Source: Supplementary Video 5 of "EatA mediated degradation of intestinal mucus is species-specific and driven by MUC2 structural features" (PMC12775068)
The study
The authors ask whether and how EatA, a protease secreted by enterotoxigenic E. coli, acts on the mucin MUC2, using recombinant proteins, mouse colon and human colon biopsies.

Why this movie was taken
It is listed as the human-donor biopsy treated with EatA; Video 6 is listed as its control. No treatment label is printed in the frames, so this rests on the caption and file order. Living colon tissue lies flat in a perfusion chamber at 37 °C. Tissue (cyan, Syto9 DNA stain) and 1 µm fluorescent beads (red, added on top to show the mucus surface; printed as "1µM") are drawn as computed surfaces from confocal z-stacks. The mucus itself is not stained. Left: side view; right: top view. The methods say a first scan precedes adding EatA (10 ng/mL) to the apical side. 8 frames, about 3 min apart, clock 0:00 to 21:01 (read as min:s). Scale bars 50 µm.

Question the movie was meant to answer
Does the position of the beads relative to the tissue surface change over time with EatA, and if so, how?

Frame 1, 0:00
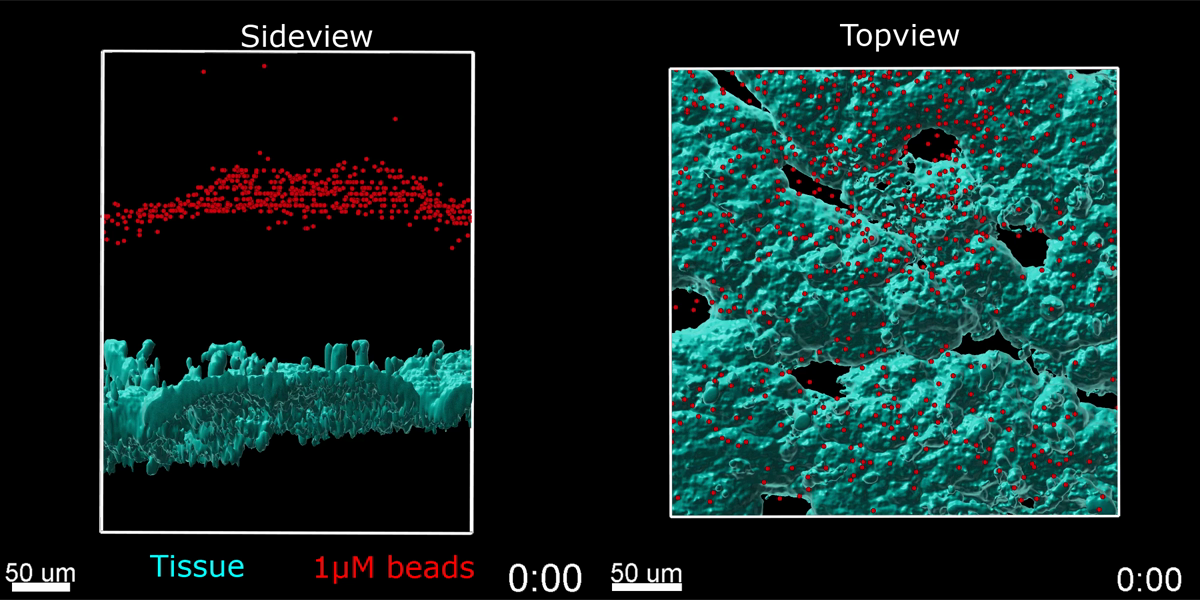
This is living human colon mucosa, an epithelium of absorptive colonocytes and goblet cells that dips into crypts. Goblet cells secrete MUC2, a huge, heavily glycosylated mucin whose disulfide-linked polymers expand on release into a hydrated net. In healthy colon, this net is attached to the epithelium and dense enough near the cells to exclude bacteria-sized particles, while fresh secretion renews it from below. EatA could breach it by cutting the mucin's protein backbone, loosening the net without having to strip its glycans.

In this first scan, which by the methods should precede the protease, the barrier appears intact. Syto9 marks the cell-rich tissue, and the unstained mucus shows itself by what it holds up: most beads rest in a band roughly 120-160 µm above the main epithelial surface, with an almost bead-free space beneath. The band is gently domed, higher over the middle, as expected of beads lying on a gel surface; the few far above are probably still in the fluid. Seen from above, beads seem to lie on the cells and over the dark gaps, some probably crypt openings or furrows, but the side view places them well above both. If EatA opens the net, beads should sink toward the epithelium; in human and mouse colon explants whose mucus was disrupted with dextran sulfate the layer thinned, and in mouse 2 µm beads reached the epithelium, within 15 minutes [PMC2923597]. Spontaneous settling or mucus loss must be judged against the control.

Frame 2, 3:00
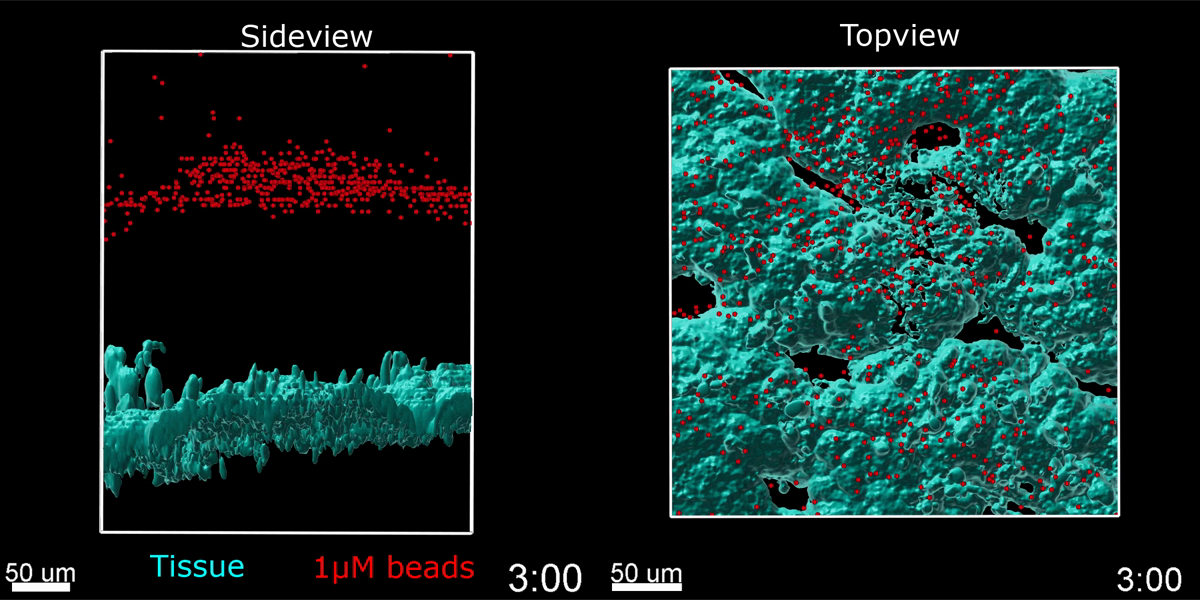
The mucus still holds the beads away from the epithelium, with no sign yet that the net has been breached. The space beneath the bead band remains virtually bead-free and has deepened by about 25 µm. Roughly half comes from the bead layer, which rose 10-12 µm, and half from the epithelial surface, which sank about 14 µm. The mucosa may be relaxing or settling in its chamber: in this paper's untreated mouse colon the surface also sinks, by about 40 µm in the first five minutes, so no protease is needed for that part. The bead rise could be fresh mucin or swelling of the gel; one interval cannot separate these.

The bead layer has also slid sideways by about 10 µm while the tissue beneath shifted slightly the other way, so its outer mucus is not rigidly tied to the cells. More beads now lie scattered above the band, either released from its loosest part or stirred up if EatA was added between scans. From above, the tissue between the crypt-like openings shows new ragged gaps, and some surface projections have changed. Epithelial cells may be shedding or separating, though weaker Syto9 signal would also break up the computed surface.

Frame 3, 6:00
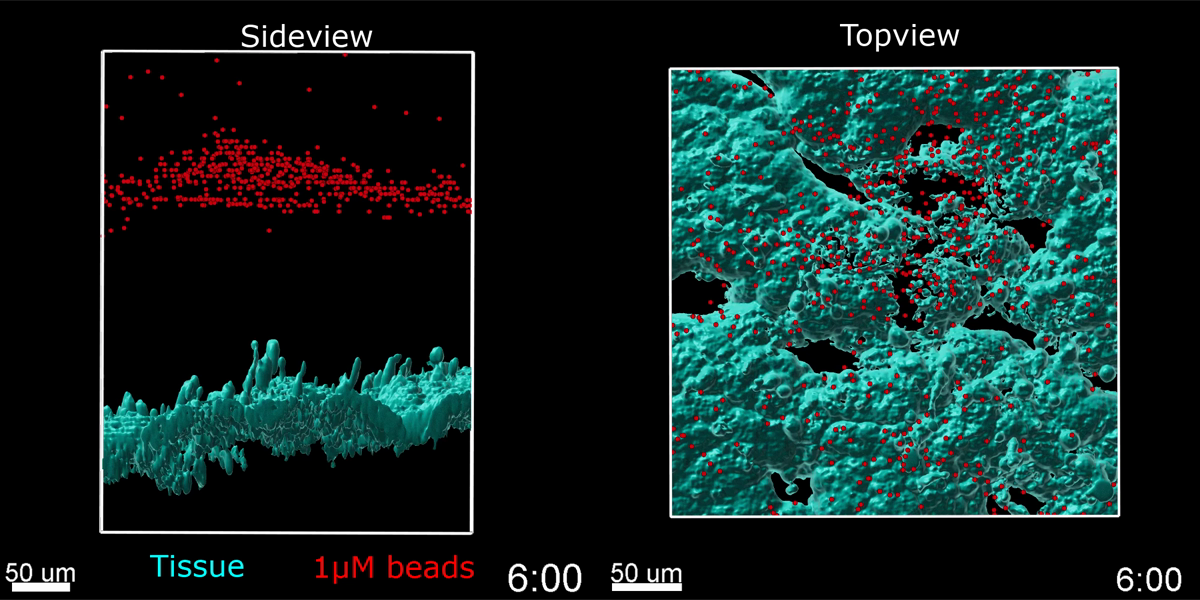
The mucus keeps its barrier function: the underside of the bead layer stays at about the same height, with an almost empty zone of more than 100 µm still separating it from the main epithelial surface. One bead sits roughly 15 µm below its neighbours, too little to call penetration. Over most of the tissue the earlier subsidence has largely slowed, and so has the rise of the layer's base, as if the quick change at the start was mainly the preparation settling.

The bead layer's crest has risen by 5-10 µm while its underside has not. The outer gel is probably swelling or loosening locally; EatA cleavage could do this, but so could fluid flow or underlying tissue movement. Flow is plausible, because beads have slid a further 10-15 µm sideways, most clearly together over one half of the tissue, and one corner of the layer has lost more than half of its beads.

In the epithelium, the ragged central gaps have widened and merged. Tall projections at one edge have gone while others stand near the middle, suggesting loosely attached or shedding cells. Cell loss, tissue folding or fading Syto9 signal could explain the gaps, but no beads are descending through them.

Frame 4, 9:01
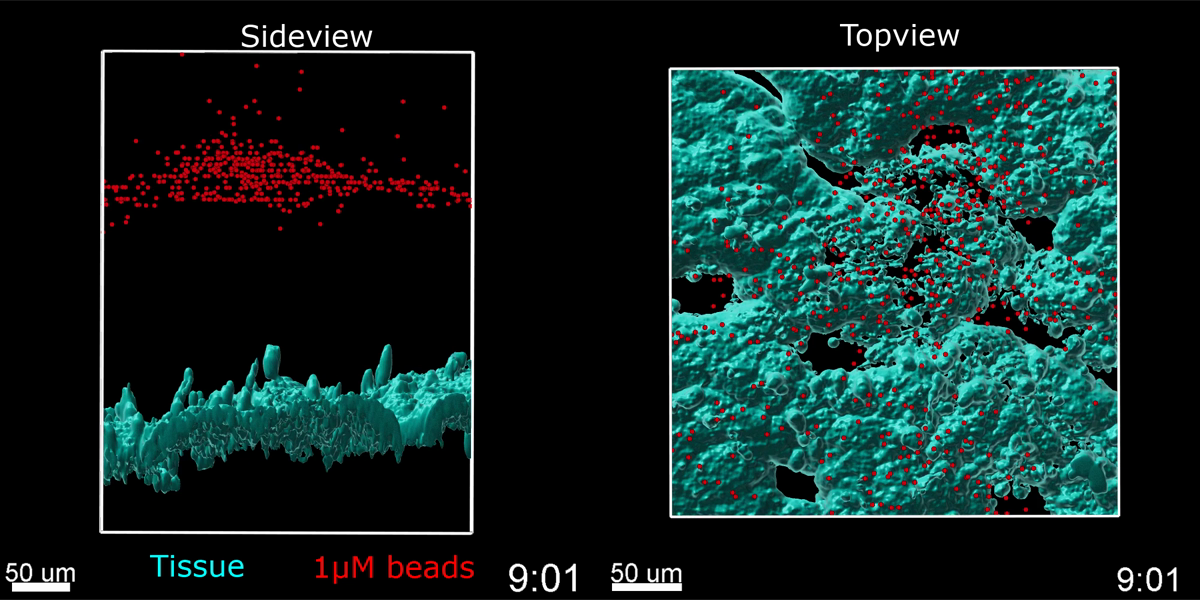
The mucus still carries the beads clear of the epithelium nine minutes in. The underside of the bead layer has risen by only about 3 µm, and well over 100 µm of nearly bead-free gel remains beneath it. Only a few beads sit about 15-20 µm below the layer, so any EatA cutting so far has not made the net passable to 1 µm particles.

The outer gel keeps the height it gained at 6:00: the crest has not dropped back, and the number of beads scattered above it is unchanged. The layer is losing beads, however, with roughly one in seven fewer detected than at 6:00 and the thinned corner emptier still. Because none collect below, loose surface mucus is probably carrying them out of the field, through EatA or simply fluid movement; the layer's sideways slide continues, now about 8 µm. Beads keep their local arrangement better than before, so what remains moves increasingly as one sheet.

In the epithelium, the largest central gap has partly filled while the one beside it has extended. That weakens my reading of progressive gap widening and favours shifting tissue or fluctuating Syto9 detection. A rounded, cell-sized body at one opening's edge may be a shedding cell.

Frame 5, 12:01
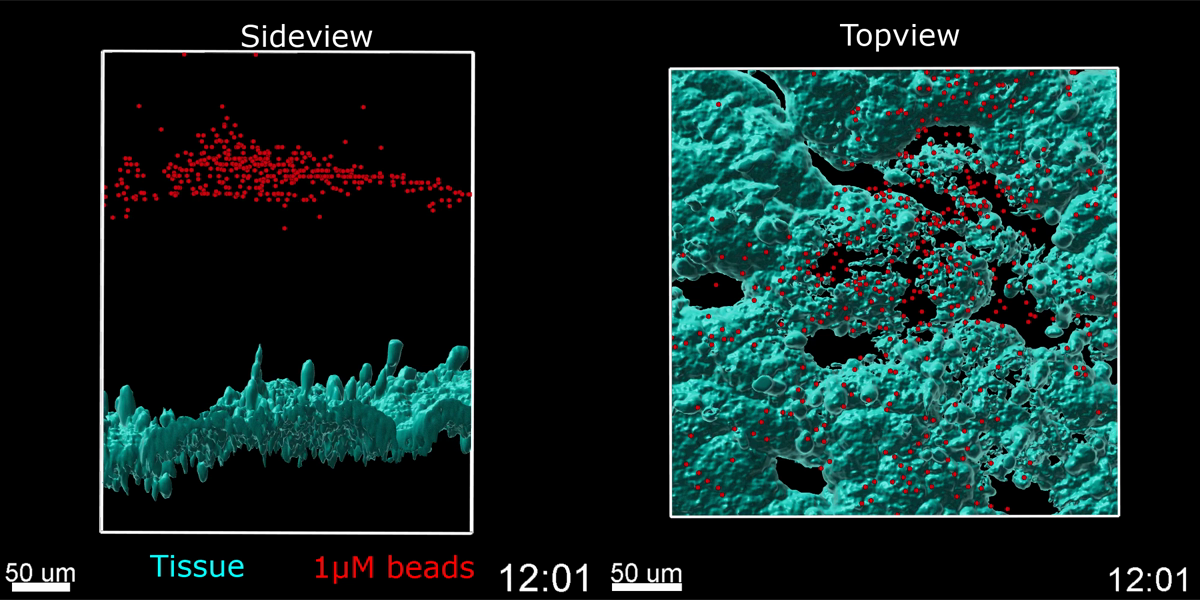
The mucus still keeps the beads off the epithelium, but its outer part seems to go on losing material. The bead layer's underside is only about 3 µm higher than before, roughly 160 µm above the main tissue surface, while the layer has become sparser again, by about 15%, especially along one flank, and fewer beads are scattered above it. Since beads are not accumulating below, they are probably leaving sideways or upward with loose mucus rather than sinking through it. EatA cutting MUC2 could release that mucus, but flow or missed bead detection could also explain the loss.

The epithelium changes more clearly. Its central gaps have reopened and joined into broader clefts, so the partial filling at 9:01 was temporary and I discounted widening too soon. Many more rounded bodies, about 10-15 µm across, now stud the surface and gap edges, consistent with colonocytes rounding up and detaching. Stress in the explanted tissue could cause this as readily as EatA, and fading Syto9 could exaggerate the gaps.

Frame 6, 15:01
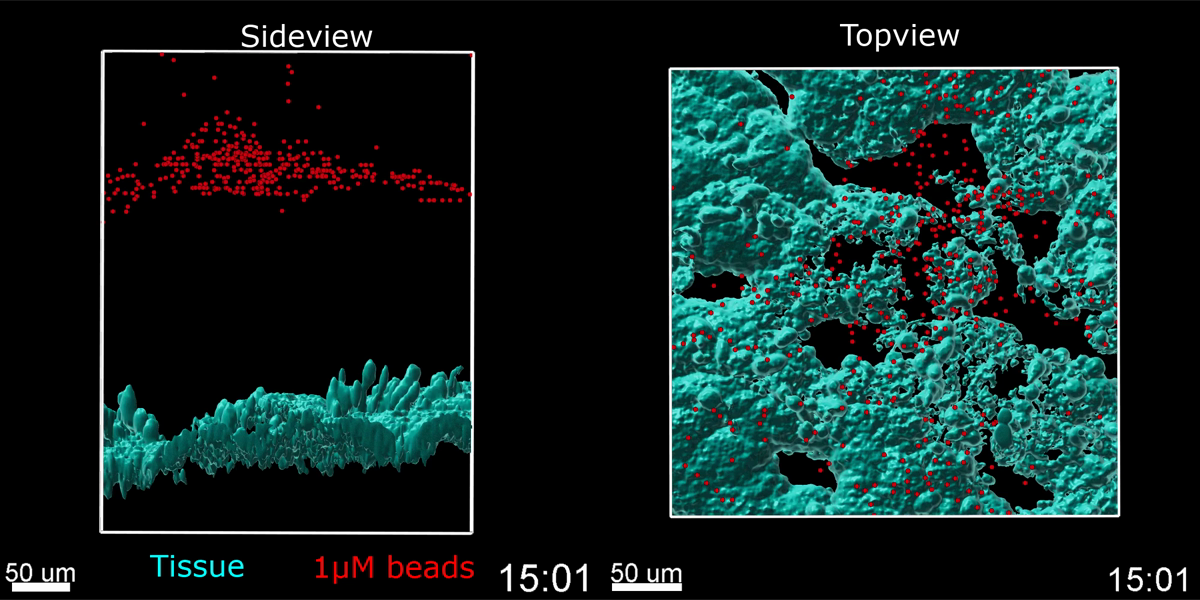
The mucus still bars the beads from the epithelium, even where the tissue beneath it is breaking up. Tissue that bridged one central cleft has largely disappeared, leaving a gap about 100 µm wide. Beads remain over it in the top view, yet the side view shows none sinking: the underside of their layer is about 4 µm higher, some 175 µm above the tissue. Beads over the gaps keep their arrangement as well as those over tissue. The net therefore probably spans the gap, supported from its sides.

More rounded, cell-sized bodies cluster along the clefts, and a central patch of epithelium is now nearly isolated. Two tall projections have gone and a group of shorter ones has appeared on one flank, as expected if colonocytes are detaching and shifting, though Syto9 fading may exaggerate the loss. The paper's human control, by its caption, is already broken into similar rounded bodies in its first scan, so explant stress can produce this without EatA.

More beads again lie above the layer, so their drop at 12:01 was probably fluctuation, although the total keeps falling slowly. Some outer mucus may still be loosening, but EatA has not made the net permeable to beads.

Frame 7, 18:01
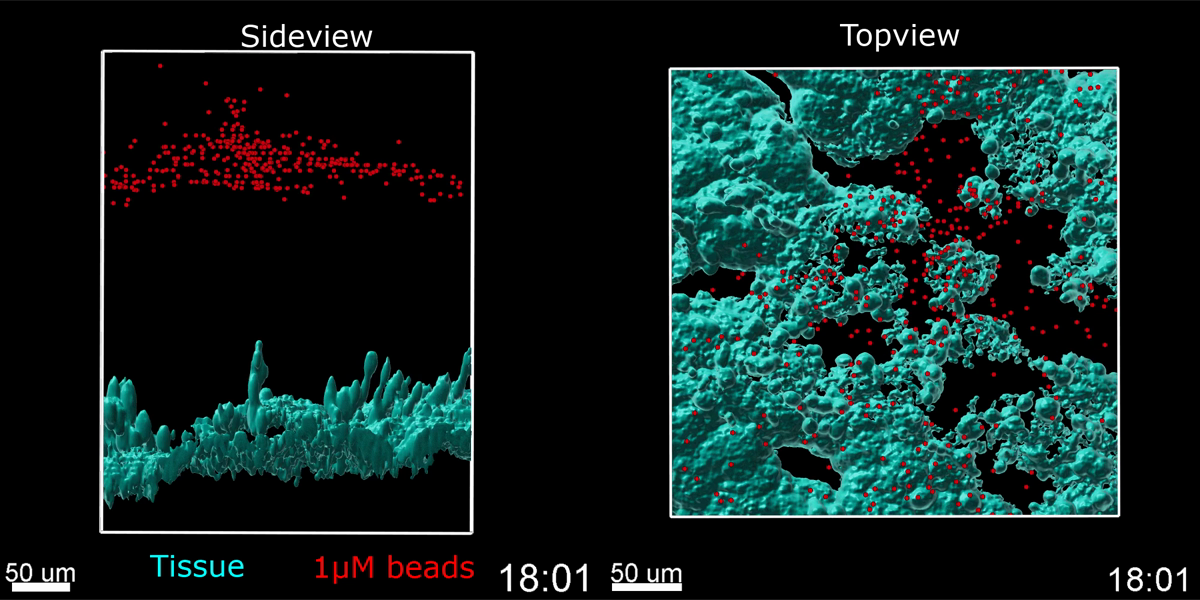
The epithelium loses continuity faster than in any earlier interval, its gaps growing from about 15 to 21% of the field, while the mucus above still behaves as an intact barrier. Thin, perforated tissue has opened into a broad gap beside the main cleft, the cleft itself has widened, and the central patch, about 55 µm across, is now almost an island. More rounded, cell-sized bodies line the edges, probably colonocytes losing contact with their neighbours. Shedding alone should expose nucleated lamina propria, though, not empty space, so poor Syto9 penetration, fading or tissue sinking below the scan probably contributes; my earlier notes leaned too heavily on cell loss.

A projection about 50 µm tall now stands mid-tissue, perhaps extruded cells or debris caught in the inner gel, yet its tip stays over 100 µm below the beads. Their layer has risen about 4 µm as a whole, base and crest together, and beads keep a similar local arrangement over the widening clefts, as expected of a cohesive net. The small rises since 6:00 add up to roughly 14 µm at the layer's base, so slow growth or expansion of the gel is more likely than random fluctuation. EatA has still produced no visible bead penetration.

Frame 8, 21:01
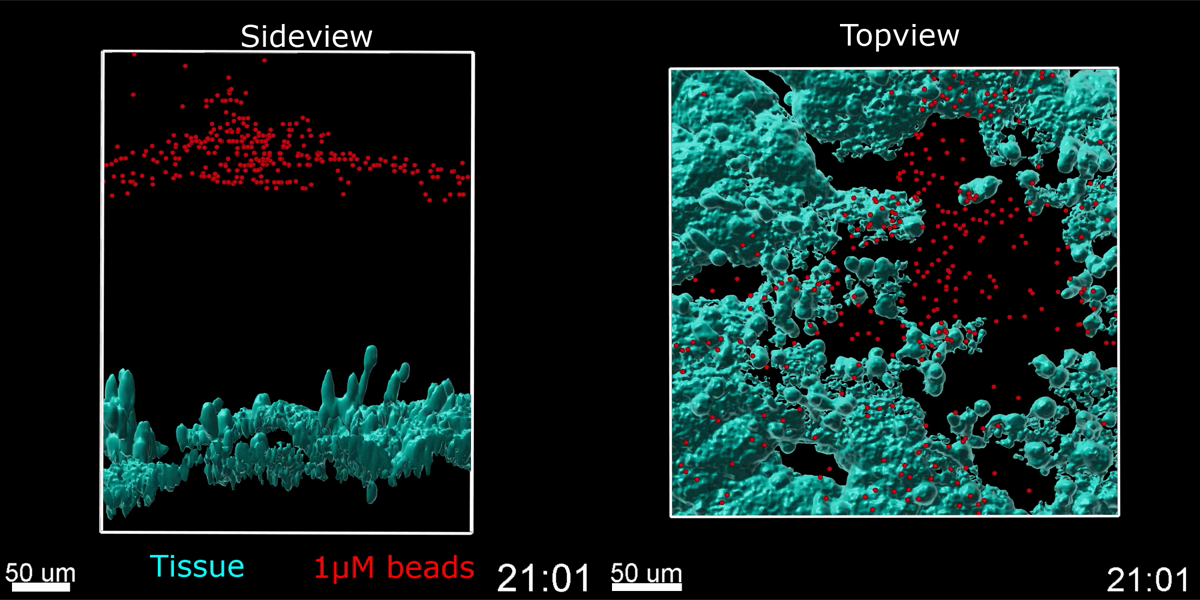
The epithelium breaks up further while the mucus still holds the beads away. The isolated central patch has disappeared, merging the clefts into a gap over 100 µm wide, with clusters of rounded bodies along its edges, and the side view shows more holes; gaps now take up about 30% of the field. Losing a patch about 55 µm across within three minutes could mean dying, detached cells floated off, but stain loss or tissue sinking out of detection remains possible. The tall mid-tissue projection is also gone, which favours loose cells or debris.

Beads over the new gap keep much of their arrangement, and the layer's underside sits about 5 µm higher, well over 100 µm above the epithelium. The mucin net therefore probably spans the gap, unless undetected tissue still supports it. The crest rises more, by 10-15 µm, and more beads sit above it, so the outer gel is again expanding or fraying.

Over 21 minutes the bead-tissue distance grew by about 70 µm: beads rose 30-35 µm and the detected surface fell about 40 µm. No beads penetrated. Human colon mucus normally grows at about 4 µm per minute [PMC11045866], so this widening needs no enzyme. EatA may have cut MUC2 without opening bead-sized pores, but this movie cannot separate that from ordinary growth.

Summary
In colon, goblet cells renew a MUC2 gel that keeps bacteria-sized particles off the epithelium. At 0:00 this biopsy's unstained mucus held the lower edge of the bead layer about 120 µm above the main Syto9-stained surface. By 3:00 the separation was about 145 µm, half from sinking tissue and half from rising beads. Afterwards the layer's base crept upward in almost every interval, about 30 µm in all by 21:01. Slow mucus growth, or expansion of a loosened net, probably contributed. The layer also slid sideways by roughly 40 µm, mostly before 9:01, then steadied into a sheet whose beads kept their arrangement. About half the detected beads were lost, mainly from 6:00 on, perhaps with outer mucus, but almost none descended.

Meanwhile the epithelium broke up. Small central gaps at 6:00 joined into clefts by 12:01, left a nearly isolated patch by 15:01, and became a gap over 100 µm wide by 21:01, lined by rounded bodies. The mucus apparently stayed cohesive above it, though fading stain may exaggerate the damage.

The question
Yes: the beads move away from the tissue. Separation grows from about 120 µm at 0:00 to 150 µm at 6:00, 160 µm at 12:01 and about 190 µm at 21:01. Focus drift cannot explain this, because beads rise while the tissue surface falls, although tissue loss makes the later distances less certain. Beads do not penetrate toward the epithelium in any frame. The overall rate, about 3.4 µm per minute, is close to the 4 µm per minute reported for human mucus growth [PMC11045866], so it could be normal secretion, cleavage-driven expansion, or both.

The controls do not settle it. The human control (Video 6) starts with fragmented tissue and patchy beads, loses most of them by about 12:00, and shows its lower beads coming closer to the tissue during the first ten minutes, so it is a poor match. In the paper's mouse movies the lower edge of the beads goes from about 140 to 130 µm above the tissue with EatA, but from 110 to 150 µm without it. The widening seen here therefore resembles the untreated mouse more than the treated one. With one biopsy per condition, and treatment known only from captions, this movie answers for direction but not for EatA's role.

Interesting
First, the bead layer thickens in the first six minutes and again in the last three, and its crest climbs more than its base (about 45 against 30 µm). Cleaved outer mucus may be expanding while the inner net stays dense. In mouse, loss of the mucus protease CLCA1 leaves a more compact layer [PMC6851300], so cutting MUC2 can favour expansion. I am moderately sure of the spread, unsure of the cause. Tracking individual beads with labelled MUC2, comparing active and catalytically dead EatA, would test it. The dead enzyme matters because a related protease, Pic, triggers mucin secretion even without its catalytic activity [PMC7705071].

Second, beads almost vanish from one corner but persist over the central gap at 21:01. Mucus there may be more firmly held, or the sliding sheet may have carried in beads from the denser neighbouring region. Confidence in the cause is low. Faster scans and bead tracks would separate retention from flow.

Third, epithelial breakup is concentrated centrally, while tissue along one side stays continuous throughout. Local cell death, contraction or handling injury could cause this, as could EatA reaching cells despite bead exclusion; the fragmented human control shows that EatA is not required. I am fairly sure of the pattern, not of cell loss. Membrane and death dyes, with fluorescent EatA and an initially intact untreated biopsy, would test these explanations.

